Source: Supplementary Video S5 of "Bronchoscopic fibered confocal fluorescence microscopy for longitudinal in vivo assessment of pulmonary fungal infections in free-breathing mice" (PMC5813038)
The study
The authors pass a thin fibre-optic microscope probe through the mouth and trachea into the lungs of living, anaesthetised, free-breathing mice, and test whether it can be used repeatedly to examine fungal lung infections (Aspergillus or Cryptococcus).

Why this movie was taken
It is given as a representative full image sequence from one infection group. A neutropenic male BALB/c mouse was instilled intranasally with spores of a GFP-expressing Aspergillus fumigatus strain and imaged 3 days later. Green is fluorescence collected at 505-700 nm with 488 nm excitation; the fungus carries the GFP and no host structure is labelled. Single panel; the oval field is the face of the bevelled S-300 probe (0.30 mm tip). The operator moves the probe by hand through different parts of both lungs, so the view changes with probe movement, and the exact position is not known. Sequences lasted about 1.5 min; the frame interval is not stated, and no clock or scale bar is visible in the two frames supplied.

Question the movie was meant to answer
What fluorescent signal, if any, does the probe pick up inside the infected lung, and what are its form, amount and distribution?

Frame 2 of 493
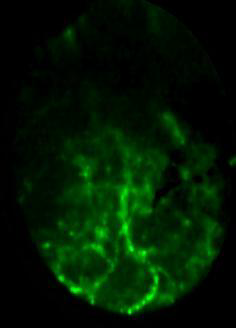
The system is the air-exchanging lung of a neutropenic mouse, three days after it inhaled *Aspergillus fumigatus* spores. Alveoli are air pockets divided by thin septa, whose elastic fibres stretch with each breath and recoil to drive air out. Inhaled spores are normally cleared by alveolar macrophages, while neutrophils kill those that germinate. Without neutrophils, in other work, spores swell and extend hyphae that branch and invade airway walls and tissue. This strain carries GFP, so the probe tests whether living fungus can be found in the breathing lung, in what form and how widely.

At this site a bright, thread-like network occupies the lung, and it probably contains GFP-filled hyphae: one long, thin strand divides into two curving arms, with shorter filaments and puncta around it. The rounded spaces between strands are about as wide as alveoli, but haze fills them, as fluorescent material just out of focus would, so they need not be open air. Elastic fibres are the main alternative, since human lung elastin shines under 488 nm light (PMC6558449). However, lung autofluorescence varies widely between species (PMC5755507), and the study's other two recordings show no such network: one holds only rounded bodies and the other is nearly blank. They seem to use a different probe, so that comparison is suggestive only. GFP and autofluorescence share this detection band, so one frame cannot prove fungal growth.

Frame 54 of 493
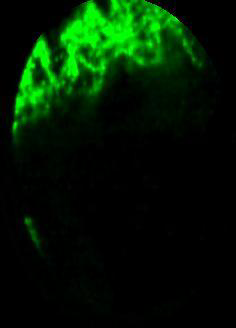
The fungus now shows itself as a branching, filamentous growth with free ends, and it is probably *Aspergillus* hyphae that the probe has been viewing since the start. For most of this interval, bright, thin filaments covered roughly a third of the probe face: they forked, crossed, bore beads and bright knobs, and many ended freely in dark space. A compact tangle sat beside them for a while, and later several long filaments hung almost in parallel. Elastic fibres in septa form closed meshes anchored at both ends, so free tips and hanging strands favour hyphae. In other work, immunosuppressed infected mice carry dense hyphal foci at the terminal bronchi (PMC7002341).

Contact then became intermittent: signal nearly vanished several times, with filaments returning at the rim in between. The dense, partly saturated tangle seen now flashed up from much dimmer tissue one frame earlier. It looks like overlapping hyphae around small gaps, although folded, elastin-rich tissue remains possible. The large dark area beside it could be an airway lumen or simply a part of the face without contact.

None of this is growth. At most about ten seconds have passed, while hyphae lengthen over minutes to hours, so probe movement and breathing explain the changes. The short rod beyond the dark area is ambiguous.

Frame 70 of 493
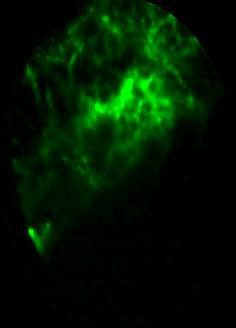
The infected tissue moved out of the probe's reach and came back within about three seconds, far too fast for fungus to die or regrow. After a brief loss, a hazy patch appeared with a row of fine, nearly parallel filaments along its margin; then nearly all signal vanished before a meshed focus returned. Breathing or the operator's hand probably lifted the tissue off the probe face and pressed it back. The bright patch went dark as a whole and returned at a similar place, so the blackout reflects lost contact and says nothing about fungal load.

The returning focus has a bright, knotted core with thin strands around it, and fits a dense hyphal clump with sparser filaments at its margin. The surrounding haze is probably fluorescence from outside the focal plane. Small rounded gaps in the core leave compressed, elastin-rich tissue possible, but the comb of fine filaments fits hyphae growing out side by side rather better. The short rod's position now holds two strands meeting at a sharp angle, which could be a hyphal branch or a tissue fold.

The large dark area persists as tissue shifts, so it is more likely to be where the bevelled face lacks contact than an airway lumen.

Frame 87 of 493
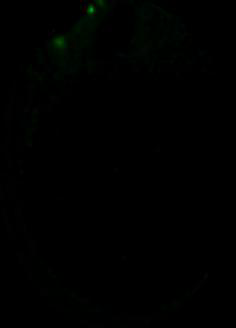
The lung pressed its most extensive stretch of bright tissue against the probe, then slid away and lost contact, all within about three seconds, too fast for fungal growth or death. The meshed focus grew larger and brighter, dropped out for a single frame, and returned with bright clumps. It then spread over nearly half of the face as a fine mesh of short strands and bright knots, the widest and brightest contact so far. Signal then shrank and vanished, partly returned as strands at the margins, and faded to two blurred spots. Breathing could drive this repeated loss and return, though hand movement could too.

The clumps fit densely packed, GFP-filled hyphae, and the mesh around them fits overlapping filaments seen at many angles. Only a few per cent of the lit area is saturated, so fine texture can be read across most of it, although crowding and blur still hide how individual filaments branch. Its irregular form looks less like alveolar septa, favouring *Aspergillus*; compressed elastin remains possible. The rounded knots could be spores, hyphae seen end-on or autofluorescent macrophages.

The angled strand pair disappeared as the tissue shifted, so it was probably not fixed to the probe. The lower face stayed mostly dark throughout, supporting poor contact rather than a particular airspace.

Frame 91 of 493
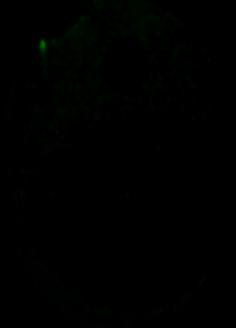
The lung surface stayed mostly out of the probe's reach and only began to touch it again at one margin. Both blurred spots were lost together, almost nothing registered for three frames, and then one small source appeared with a faint haze beside it. All this probably took under a second, so no fungus died or grew. An anaesthetised mouse breathes about one to a few times per second, so a single breath could separate and return the tissue, though one cycle cannot exclude the operator's hand.

The new source is slightly elongated with a faint tail, as a short hypha or germinating spore would be, but an autofluorescent macrophage or elastic fibre smeared by motion would look similar. It lies near one of the lost spots, yet the blackout prevents saying it is the same object. The weak haze is probably tissue fluorescence from beyond the focal plane. This brief return adds no evidence for or against the dense hyphal growth proposed earlier.

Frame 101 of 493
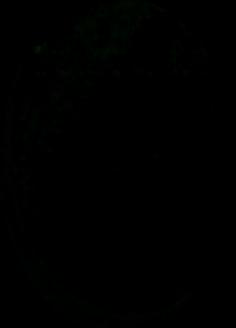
The lung pressed back firmly for a single instant, and that contact is the main event before the present near-darkness. Just after the last note, several blurred patches came to the same margin. Nearly all signal then vanished for several frames and one smeared patch returned. One frame later a broad, bright chain of clumps and short, slanting pieces lit that whole stretch of rim, with haze spreading over much of the upper face; it was gone in the next frame, and only a dim trace remains. The two wider contacts were probably about a second apart, similar to the previous loss and return. That spacing fits slow breathing under anaesthesia and modestly favours it over the operator's hand, though so few cycles cannot settle it.

The same stretch of rim lit up twice, so the same tissue may be returning. The brighter chain shows how much fluorescent material lies just out of reach: clumped, GFP-filled hyphae would look like this, and so might an elastin-rich tissue edge, because no branching is resolved. The small source seen before came back tilted and broader, so I give less weight to its tail as a short hypha. The darkness again says nothing about fungal load.

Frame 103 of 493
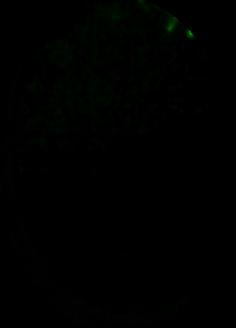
The lung is touching the probe again, but at a different stretch of its edge, so the tissue is probably sliding or tilting across the tip as well as moving toward and away from it. The dim trace from the last note was lost, one smeared source showed at the rim, and then two brighter ones appeared farther along it, with a weak haze over the nearby part of the face. All this probably took under half a second, too fast for fungal growth. Breathing can shear tissue past a fixed probe, but a small turn of the operator's hand would do the same, so I give less weight to my earlier suggestion that the same piece of tissue was returning in a breathing rhythm.

One source is elongated and blurred, the other compact and sharper. They could be short hyphae, fungal cells, autofluorescent macrophages or cut ends of elastic fibres; neither shows branching. The haze is probably tissue beyond the focal plane.

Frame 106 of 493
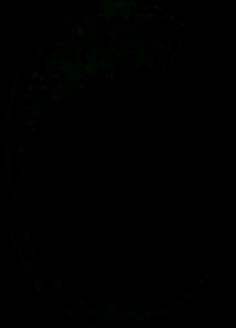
The lung pressed more widely against the probe for an instant, then pulled away again, all probably within about half a second. A curved chain of blurred clumps appeared along the stretch of rim opposite the two earlier sources, while those sources weakened without vanishing at once. A brighter chain had lit this same stretch only four frames earlier, so the same tissue is probably being pressed back, sooner than the roughly one-second spacing of the earlier contacts. A faint haze reached about halfway across the face. The chain then faded to a dim band and one compact spot, and now only a trace of haze remains near the rim. Because both stretches were briefly in contact together, approach and retreat with some tilt explains this better than simple sliding. The uneven spacing leaves breathing and the operator's hand both possible.

The chain could be a bundle of GFP-filled hyphae, or the elastin-rich edge of a septum or airway wall seen out of focus. Broad streaks running inward from the rim could be fibres, hyphae or motion smear. No branching is resolved, so this contact does not strengthen the case for *Aspergillus*, and its loss does not mean that fungus is absent.

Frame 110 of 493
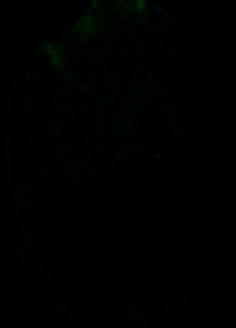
The lung eased back against the probe after another loss of contact, probably within about 0.7 seconds. The last haze disappeared, a small source flickered at the rim and was lost, and then several blurred patches returned along that margin, with faint haze reaching past the middle of the face. The tissue therefore came closer again, but not in one smooth sweep. About a second probably separates this contact from the previous wide one, which again allows for breathing under anaesthesia, though the brief flicker between them could mean that the operator's hand also moved.

The patches are separate, and the one farthest along the rim is elongated, with a dim extension inward. They could be clumps of GFP-filled hyphae, autofluorescent macrophages or elastin-rich folds meeting the probe at a few points. Without resolved filaments or branching, this contact supports none of these over the others. The part of the face that stays dark probably still lacks contact.

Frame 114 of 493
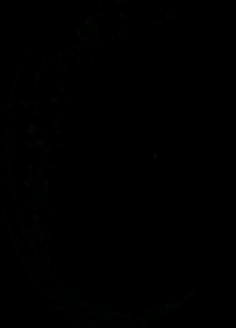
The lung pressed briefly closer, then drew away until almost no tissue signal reached the probe, all probably within 0.7 seconds. The blurred patches first sharpened into a brighter curved chain hugging the rim, including one elongated piece and a compact spot. The chain was almost gone one frame later, and the weak haze then faded too, as expected of tissue backing out of range rather than of fungus dying.

Similar chains appeared along this margin seven and eleven frames earlier, so the same stretch of tissue is probably returning. Its returns are unevenly spaced, by about seven, four and seven frames since the patches first came to this margin. That allows for slow breaths with hand movement superimposed, but does not show a steady breathing rhythm. The chain could be GFP-filled hyphal clumps or an elastin-rich tissue edge; no branching was resolved.

The remaining faint trace mostly follows the probe's outline, and a tiny speck kept its place throughout, so both are probably background from the probe, not fungus.

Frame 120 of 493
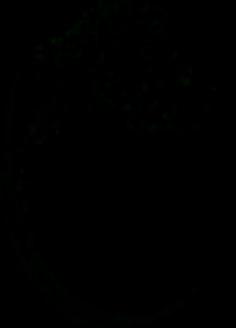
The lung stayed almost entirely out of the probe's reach for about a second, apart from one glancing touch, and has only now begun to come back. A small source showed at the rim, shifted outward over three frames and was gone by the next, as if tissue slid past the edge of the face rather than simply backing away. Very weak signal has since returned as an oblique band near that margin, with patchy haze spreading inward.

If slow breaths had been bringing the same stretch of tissue back about once a second, the chain should have reappeared by now. Only this faint touch came, so I give the breathing rhythm less weight than in my last note; irregular hand movement, or both together, fits as well.

The band could be out-of-focus hyphae or autofluorescent elastin. It is too faint to show filaments or branching, so it adds nothing about *Aspergillus* load.

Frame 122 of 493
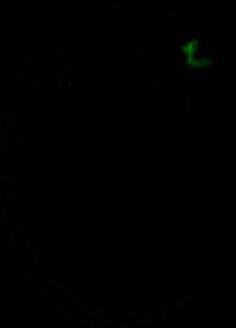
The lung has touched the probe at a different point: one small, bent structure now lies near the rim, across the face from the faint band in the last note, which has gone. Only about 0.4 seconds have probably passed, so the structure moved into range and did not grow. Contact did not spread from the band as I suggested, and that signal was so weak that I should not have read it as a clear return of tissue.

The structure has a broad, pointed end, a narrow waist and a slightly dimmer arm at roughly a right angle. It could be a bent or branching GFP-filled hypha, or two short ones crossing. *Aspergillus* typically branches at about 45 degrees, so the wide angle does not favour a branch, though tilt or motion during scanning could distort it. A septal corner rich in elastin or a misshapen macrophage also fits. The lack of surrounding network modestly favours a separate fungal fragment, but tissue touching at one point would look equally isolated.

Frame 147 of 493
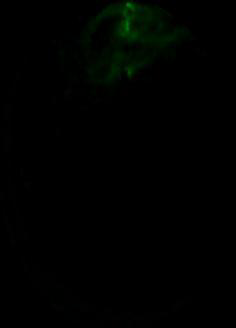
The lung brought back a connected structure in place of the small bent piece, and its form no longer fits a separate fragment. In the very next frame a loop of hazy bands appeared there, crossed by a brighter V and bearing thin strands that ran outward and ended in the dark. It then narrowed to a bright clump with several finger-like prongs, joined by a thin, S-shaped strand whose far end seemed to stop in a small knob. A tuft of GFP-filled hyphae with one long, bent filament would look like this, and the prongs and apparent free end modestly favour it. Elastin-rich septal edges around airspaces could also give the loop and the wavy course.

That structure was lost, and a hazy patch with one bright round spot touched the opposite side for a moment. After more darkness, a faint strand with a bright spot returned to that side and dimmed. Just now a hazy meshwork fills part of the face, its broad bands enclosing rounded gaps, with a short, brighter straight segment inside it. It could be septa or overlapping hyphae, in either case partly out of focus. The whole interval was probably under five seconds, so contact changed, not fungal growth.

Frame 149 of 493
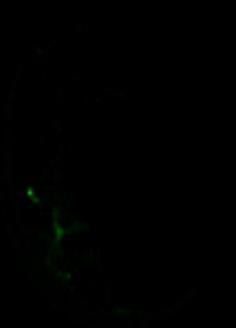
The lung swung off the probe at one margin and touched it at another, probably within about 0.4 seconds. The hazy meshwork was lost in a single frame, the face went nearly dark, and a different set of structures then appeared well away from it. The tissue therefore tilted or jumped rather than slid smoothly, which a breath or a turn of the operator's hand could cause; nothing grew or died.

The new contact shows a bright node with three arms, one broad and faint, another curving to a small clump. Hyphae crossing or branching at different depths could make such a node, with the fainter arms out of focus. Alveolar septa also commonly meet in threes, and elastic fibres are concentrated along alveolar mouths; the wide angles fit that better than *Aspergillus*'s typical acute forks. However, the study's other recordings show no septal network, so a host source cannot simply be assumed.

The brighter, two-part body nearby seems separate. It could be a short hypha, paired fungal cells or an autofluorescent macrophage, and one frame cannot decide.

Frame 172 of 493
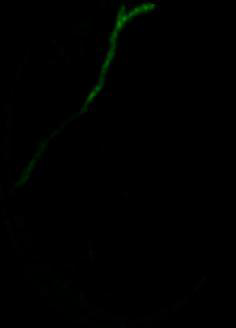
The clearest candidate for a single branching hypha so far now lies across the probe: a long, thin strand, nearly free of surrounding network, that forks at one end. One arm leaves the trunk at about 50 degrees, close to *Aspergillus*'s typical 45 degrees. GFP filling a hypha would produce such a continuous outline of nearly even width, and the dim middle stretch probably dips out of focus. Its apparent width matches that of the filaments in the dense growth seen at the start, so I favour a hypha. The strand does bend, and elastic fibres along alveolar mouths or airway walls also run long and divide, so this is not proof.

The strand did not grow here, since the whole interval probably lasted about four seconds. Tissue first came and went as wide-angled nodes, then two structures on opposite sides stayed in view together, one with a swollen end and a tapering tail. Their slightly different shifts suggest that the tissue was deforming or turning. For a single frame a closed, angular loop replaced them, and then a right-angled piece with a bright tip followed. These wide joints and the loop could be septal junctions or crossing hyphae, so host fibres and fungus may both contribute signal.

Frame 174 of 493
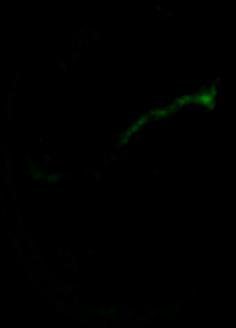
The lung pulled away and touched the probe again within about 0.4 seconds, and the strand now in contact may be the last one bent and turned. The forked strand was lost in a single frame, leaving only faint haze. A dim spot at the rim then came up as the bright end of a new strand, so the tissue probably made contact there first. The near-dark frame prevents tracing one strand to the other.

This strand is wavy and flares into a triangular end with two short, widely spread arms. Its shaft is about as thin and even as the forked strand, so it could equally be a GFP-filled hypha, with the flare being a fork, a small hyphal clump or several tips seen together. An elastic fibre broadening where it joins a septum or airway wall would also flare, and slack fibres can be wavy. The shape alone does not separate the two. The faint bent piece across the face could be its continuation beyond an out-of-focus gap, or separate tissue.

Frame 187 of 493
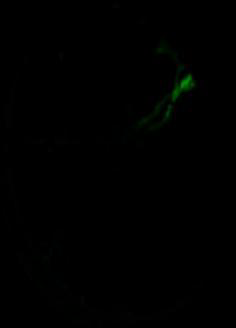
The same structure stayed against the probe for most of about 2.4 seconds, and the single strand in my last note now proves to be at least two thin strands lying side by side. It split into two lines near its far end, straightened, broke into pieces as it shifted toward the rim, and returned with its flared end. These shifts could be breaths, though hand movement could also cause them. The faint piece across the face moved roughly in line with it, supporting a continuation through an out-of-focus gap.

The bright node has now probably tilted: two slender strands leave it on one side and converge again farther on, enclosing a narrow slit, while a faint curved arm leaves on the other side. A small bundle of GFP-filled hyphae growing together from a clump would open out this way, and the strands' fairly even width fits that. Elastic fibres converging at a septal junction, or a septum first seen edge-on, could do the same. For more than ten frames almost no surrounding network appeared, which a lone hyphal bundle explains simply, but poor contact could hide tissue around it. Nothing grew; the separation reflects a changed viewing angle or tissue deformation.

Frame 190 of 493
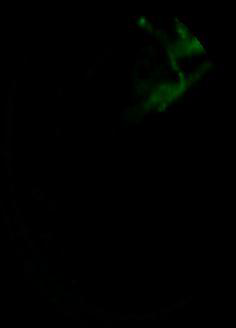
The lung pressed more of its tissue into the probe's reach, and the slender arms of my last note gave way within one frame to a connected network. Broad, hazy bands appeared around two dark gaps, with one thin strand running between the gaps. Over the next two frames, the strand stayed joined to hazy tissue at both ends while it shifted, looked beaded, then bent. All this probably took about half a second, so tissue moved or deformed and nothing grew.

Two readings fit. A shared wall between neighbouring alveoli would look like this: the bands would be septa tilted or out of focus, and the strand a septum edge or elastic fibre that slackens as the tissue relaxes. A GFP-filled hypha bridging two out-of-focus hyphal clumps fits too, and the beading could be septation or merely uneven focus. The bright segments are no thicker than the earlier filaments, so size does not decide between them.

The earlier strands' apparent isolation was weak evidence for hyphae, because surrounding network may simply have been out of reach.

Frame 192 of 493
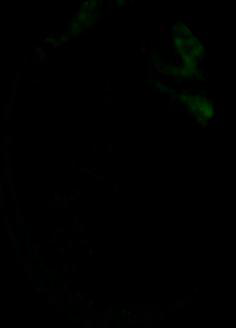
The lung lost contact completely for one frame, then came back against the same stretch of rim, dimmer and differently arranged, all probably within about 0.4 seconds. The strand that joined the two hazy areas is not visible now. A dark gap separates a small loop with spreading limbs from a wedge that tapers inward. If this is the same tissue, it returned tilted or folded, with the strand out of focus; if not, a neighbouring piece slid in. The blackout prevents tracing it, so neither the shared-wall nor the hyphal reading gains support.

The loop's broad, uneven limbs around a rounded gap could be autofluorescent septa or an alveolar mouth, or blurred, overlapping *Aspergillus* hyphae that enclose a gap; at this brightness and focus the form does not favour one.

Weak patches also touch a separate stretch of rim, while the middle stays dark. The tip may sit in an airway or airspace whose walls reach only its edges, though uneven contact with the bevelled face would look the same.

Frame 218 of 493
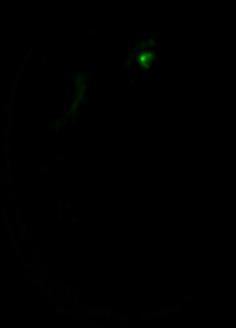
The lung presented one long strand in place of the loop and wedge, then drew most of it out of reach, all probably within about five seconds. A small ring and separate patches touched first. A compact bright spot then lined up with a hazy clump and a thin strand, until they formed a nearly continuous line across the face. The line then bent sharply near one end, while its thickening opened into a narrow eyelet bounded by two strands. It closed and straightened again, broke into segments, and left one compact body and a faint curved strand. Pieces seen as separate can therefore belong to one structure that meets the focal plane unevenly, and nothing grew.

The eyelet shows that the thickening consists of at least two strands lying together, much like the slit in the earlier strand, so its uneven width need not mean a septum edge. A bundle of GFP-filled hyphae that thins to a single filament fits well. The thin part also bears a short, acute, bright-tipped side arm, as an *Aspergillus* branch would. Elastic fibres can also split, rejoin and divide, so this modestly favours hyphae without proving them.

The remaining body could be the thickening seen nearly end-on, a fungal clump or an autofluorescent macrophage; gaps in contact prevent tracing it.

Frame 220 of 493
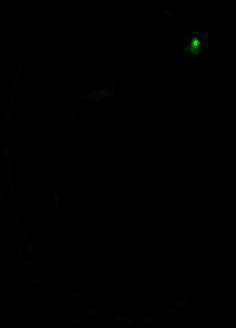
The lung is still only grazing the probe, and the tissue in reach probably swung toward the rim and part of the way back within about 0.4 seconds. The compact body and faint strand gave way to one small, dim, wedge-shaped piece at the rim. A bright body with a short, dim tail then appeared between those two positions, and a fainter patch returned well away from it. Such a quick reversal fits a breath or a twitch of the operator's hand, not fungal growth.

If the bright and faint pieces are the same pair as before, they now lie farther apart along roughly the same line. Elastic lung tissue stretched by a breath could separate them this way, as could tilt bringing different parts into focus, but the intervening loss of the faint piece prevents tracing them.

The body's changed outline makes its shape poor evidence of identity: a GFP-filled hyphal clump, an autofluorescent macrophage and a septal fibre seen nearly end-on all remain possible. No branching is resolved.

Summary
A neutropenic mouse lung inhaled GFP-expressing *Aspergillus* three days earlier. In other work, lack of neutrophils lets germinating spores form invasive hyphae, often in dense foci at the terminal bronchi (PMC7002341). The lung moves with each breath, and any elastic-fibre autofluorescence shares the detection band with GFP. Times assume 493 frames in about 90 seconds; such systems can run at 12 frames per second (PMC5755507), so intervals may be up to about half as long. My notes cover only the first 40 seconds on that assumption.

For about the first seven seconds, bright, forked and beaded filaments with free ends covered much of the face, probably hyphae. Contact then became intermittent, with dense tangles and clumps returning until about 14 seconds. From roughly 15 to 22 seconds, tissue mostly lost contact, returning briefly at the rim. From about 22 seconds, looped networks, pronged tufts, isolated bodies and thin single or paired strands alternated, one of them forked. These changes took fractions of a second to seconds, so breathing or hand movement explains them, not fungal growth or death.

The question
The probe clearly picks up fluorescence as branching filaments, dense meshed foci, thin strands and compact bodies, distributed unevenly among the sites viewed. Frames 2–40 hold the extensive filament growth, frames 54 and 70–79 the dense foci, and frames 172, 187 and 207–212 the forked, paired or side-branched strands.

The early filaments, with forks and free ends, are the best evidence for hyphae. The sparse later strands have similar apparent width and are reasonable candidates; hazy loops such as frames 147, 190 and 192 are ambiguous. The study's other two recordings show no septal network, one holding only rounded bodies and the other nearly blank. This weakens the case for host autofluorescence, but they seem to use a different probe and their display ranges may differ, so the source remains unproven here. Amount cannot be measured because contact varies: near-dark frames 101 and 120 do not show absence of fungus. Distribution cannot be mapped without known probe positions.

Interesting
1. Signal averaged over the view fell more than thirtyfold between the first seven seconds and the later strands, while individual strands dimmed only about twofold. Most of the drop therefore reflects less fluorescent material in reach, as expected if the probe left a dense fungal focus for sparser tissue, or lost contact. I am confident of the patchy signal and moderately confident that it is fungal. Uninfected neutropenic controls with the same probe, spectral separation, and fungal and elastin staining of the imaged sites could test this.

2. Around frames 186–187 and 211–212, apparently single strands opened into two that rejoined around a narrow slit. They may be hyphae growing side by side in a bundle, or elastic fibres parting as tissue deforms. Confidence is low to moderate. Imaging GFP fungus in a lung with separately labelled elastin would distinguish them.

3. The same stretch of rim regained contact around frames 93, 100, 104 and 111, at uneven intervals, and then the pattern broke down. Breathing may drive tissue toward and away from the probe, with hand movement superimposed. Confidence is low, as few cycles were seen and no steady rhythm emerged. A clamped probe, recorded respiration and a brief breath-hold would test this.

